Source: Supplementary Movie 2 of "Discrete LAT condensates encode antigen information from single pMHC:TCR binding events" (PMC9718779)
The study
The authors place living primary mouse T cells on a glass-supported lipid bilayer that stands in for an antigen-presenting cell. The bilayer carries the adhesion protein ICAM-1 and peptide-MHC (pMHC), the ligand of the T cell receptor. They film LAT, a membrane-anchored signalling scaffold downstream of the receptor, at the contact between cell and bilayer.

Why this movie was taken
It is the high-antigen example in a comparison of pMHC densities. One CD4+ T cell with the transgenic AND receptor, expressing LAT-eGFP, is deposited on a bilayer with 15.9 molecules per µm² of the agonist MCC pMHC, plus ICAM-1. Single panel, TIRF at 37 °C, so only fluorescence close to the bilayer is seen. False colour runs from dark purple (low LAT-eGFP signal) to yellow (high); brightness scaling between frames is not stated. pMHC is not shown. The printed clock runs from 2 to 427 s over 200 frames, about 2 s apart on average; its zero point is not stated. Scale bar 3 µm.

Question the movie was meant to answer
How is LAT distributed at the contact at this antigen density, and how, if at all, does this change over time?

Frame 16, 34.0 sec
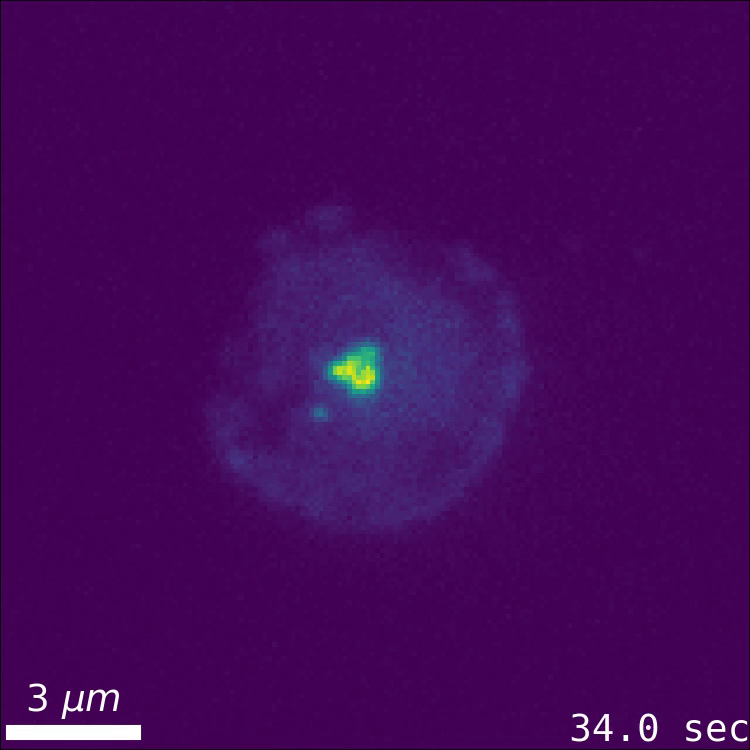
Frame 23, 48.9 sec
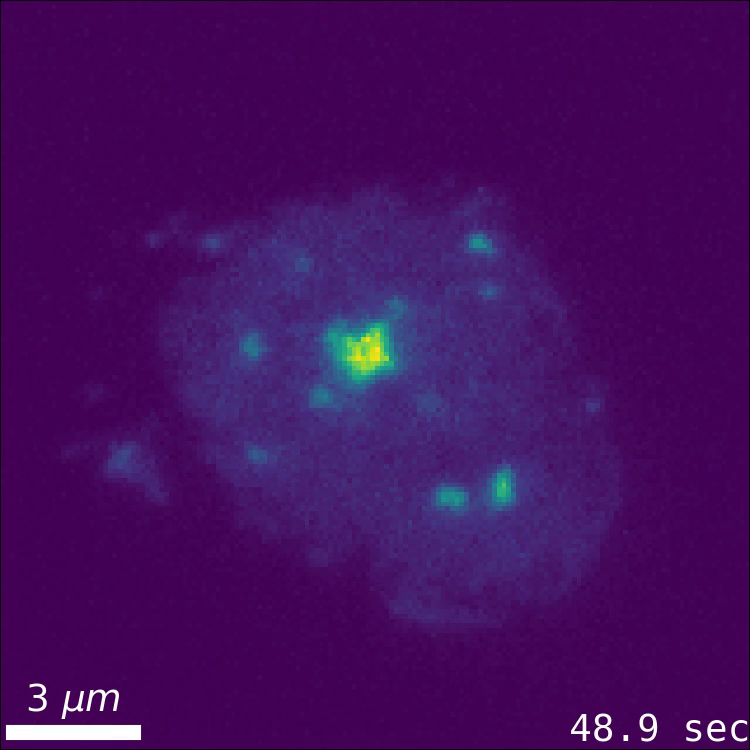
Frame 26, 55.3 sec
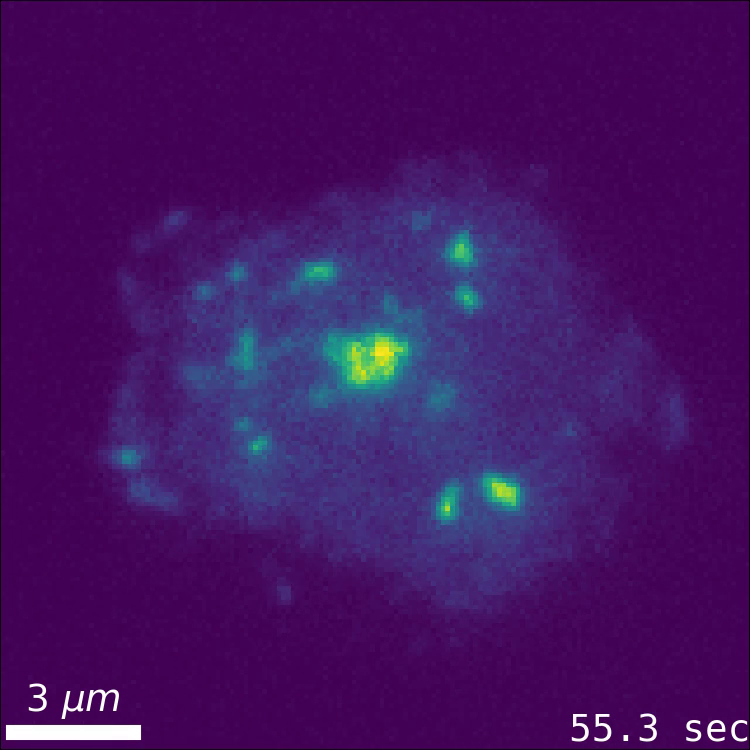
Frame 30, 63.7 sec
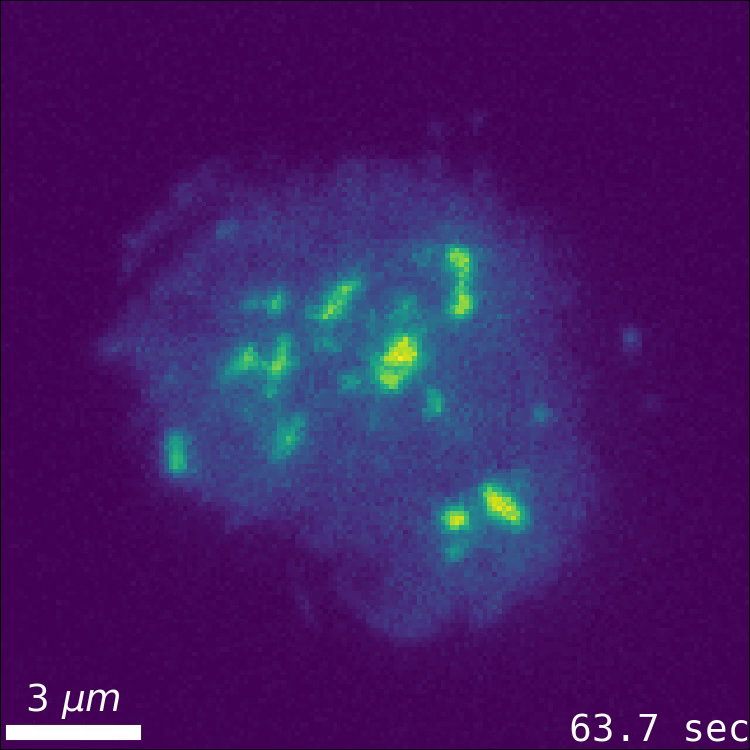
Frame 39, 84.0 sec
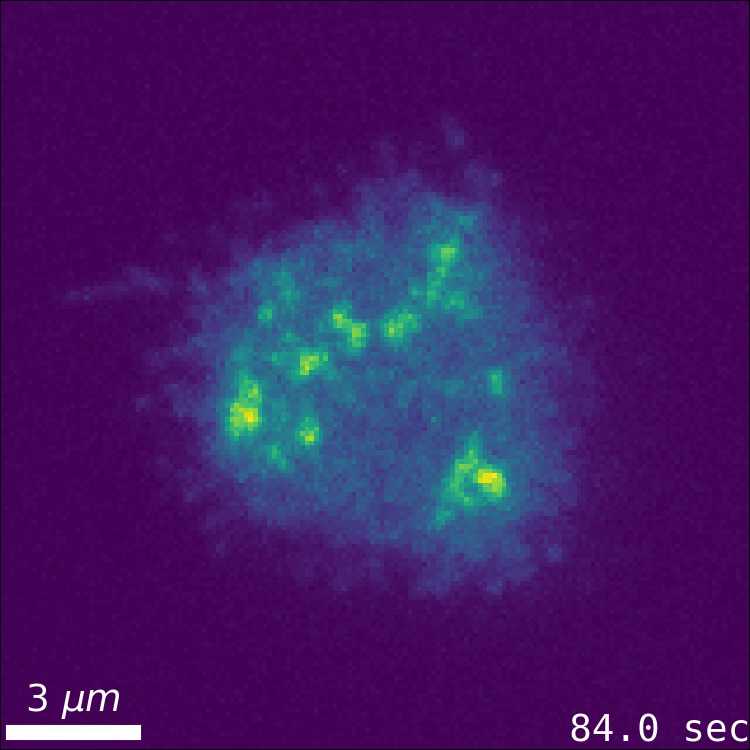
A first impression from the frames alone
New contact seeds bright LAT clusters early, but late lobes and flaps stay LAT-poor. Seen: during first spreading, puncta appear near the edge by 38 to 40 s and are strong by 48.9 s, within seconds of membrane arriving. Late lobes reach 2 to 3 µm outward at 303 s, and other flaps at 328 and 401 s, with dim LAT and no comparable clusters. Possible reasons (inference): the flaps last only about 8 to 15 s and may be too brief or too loosely apposed; free pMHC nearby may have been swept away or already bound; free LAT, kinase activity or receptors may have run down; or the fresh membrane lacks receptors. If contact time is matched, this would mean the cell's competence to start LAT clusters falls within minutes at high antigen.

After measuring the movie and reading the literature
Late T-cell flaps may be too brief for clusters
In one filmed T cell, all six flaps pushed out minutes after landing lacked bright LAT clusters, but they covered so little surface for so short a time that fewer than two were expected, so the film cannot show that the cell has lost its ability to make them.

The tests that would settle this finding cannot be run: there is no pMHC or apposition channel, no second high-antigen landing, and hardly any late flap that stays put for 20 s. What follows concerns one cell.

A T cell landing on a strongly stimulating bilayer makes bright LAT clusters within its first minute. Minutes later it pushes out flaps that look empty. Has it lost its ability to start clusters?

The pictures are right. Two puncta appear at the lower right at 40 s and many more by 50 s. The late flaps are real and dim, at 0.30-0.58 of interior signal, even after undoing the per-frame rescaling. None of six flap regions held a bright cluster; three held weak, brief spots.

But the comparison is not like with like. Over half of the early ground stays covered for 10 frames (about 21 s); after frame 60 only 4-7% does. A point in a late flap is covered for a median 6-11 s, whereas early clusters away from the edge appear at a median contact age of 23 s, 10 of 31 within about 13 s. Applying early rates to the area and age of the six flaps predicts only 1.76 bright clusters, so finding none has probability 0.17.

At contact ages up to 6 frames, bright births are alike: 4 in 985 um2 s early and 5 in 1834 late (p=0.73). At 7-12 frames they are not: 5 in 570 early, none in 523 late. Pooled, the late rate is about a third of the early one (one-sided p about 0.06). A pixel-based measure also falls late. Both use a threshold set by the bright interior, which disfavours dim flaps, but a real drop is not excluded.

In the low-antigen movie, young membrane has about half the signal of old in every epoch, so dim new membrane is not a sign of a tired cell there.

The source paper gives a mean 23.2 s delay from receptor binding to condensation and says the cell "is not shut off". Condensates keep accumulating for 200 s at low density, and few form near the boundary. Against a simple delay argument, its simulation gives a whole-cell wait of only about 5 s at high density, because many events run in parallel. The limited area and time of each flap is thus the stronger argument.

My reading: brief, small and perhaps loosely apposed flaps suffice (about 65% for brevity). Fading competence remains possible, near 10%.

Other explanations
1. Loose apposition or LAT-poor membrane in late flaps (about 17% as main cause; likely contributor). For: young sheet 0.33-0.37 of interior late, 0.60 early. Against: in Movie 3 young membrane is about half of old in every epoch, so dimness is not specifically late. No RICM in the movies opened.

2. Cell-wide competence falls within minutes (about 12%). For: bright births at 1-12 frames 9/1555 early, 5/2358 late; 0/523 at 7-12 frames; total condensed LAT falls after its early peak (Fig 1c; cluster excess 7.2 at frame 25, 0.2-0.9 in frames sampled from 60 on); only 3 strictly new interior clusters found after frame 150. Against: no difference up to 6 frames; source says the cell is not shut off; Fig 1c partly recovers near 210 s; the total must fall when a synchronised first wave ends (Supp Fig 1c,d).

3. Local loss of free pMHC or receptor (about 5%). No pMHC channel; untested.

4. Display scaling alone (about 1%). Rescaling is present, but ratios still show dim flaps.

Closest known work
PMC9718779 (source; opened, passages and figures listed): nearest. Same movie; explains condensation by a stochastic delay clocked from each binding event and states the cell is not shut off. Left over: the measurement of late flaps in this one cell, which gives no resolved new effect.

PMC4923147 (review; opened, passages): TCR microclusters are continuously generated at lamellipodial edges and sustain signalling, citing Yokosuka 2005 and Varma 2006 (not opened). Differs: TCR rather than LAT clusters, stable rather than short-lived edges.

PMC6336795 (abstract only): delays between recruitment steps in microclusters; no late flaps.

PMC12936205 (abstract only): outward-moving microclusters; different phenomenon.

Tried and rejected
- Per-pixel hazard at three coverage thresholds: falls late, against my reading; it penalises dim flaps and counts cluster area, so it is reported but not the main test.
- Local-contrast births: late rate higher, p=0.001; rejected as evidence of competence because most are brief marginal spots.
- New interior clusters after frame 150: only 3 under a strict rule, so late interior nucleation is weakly shown.
- Movie 3 bright fraction: higher in young than old membrane (0.07-0.13 against 0.02-0.04), but referenced to the young median, so dominated by edge gradients; unusable.
- Background noise as absolute gain: unreliable before frame 26.
- Repeated frames: none identical. Bleaching not tested separately.
- Choice of windows and the 1.3x cut-off was mine and made after viewing.

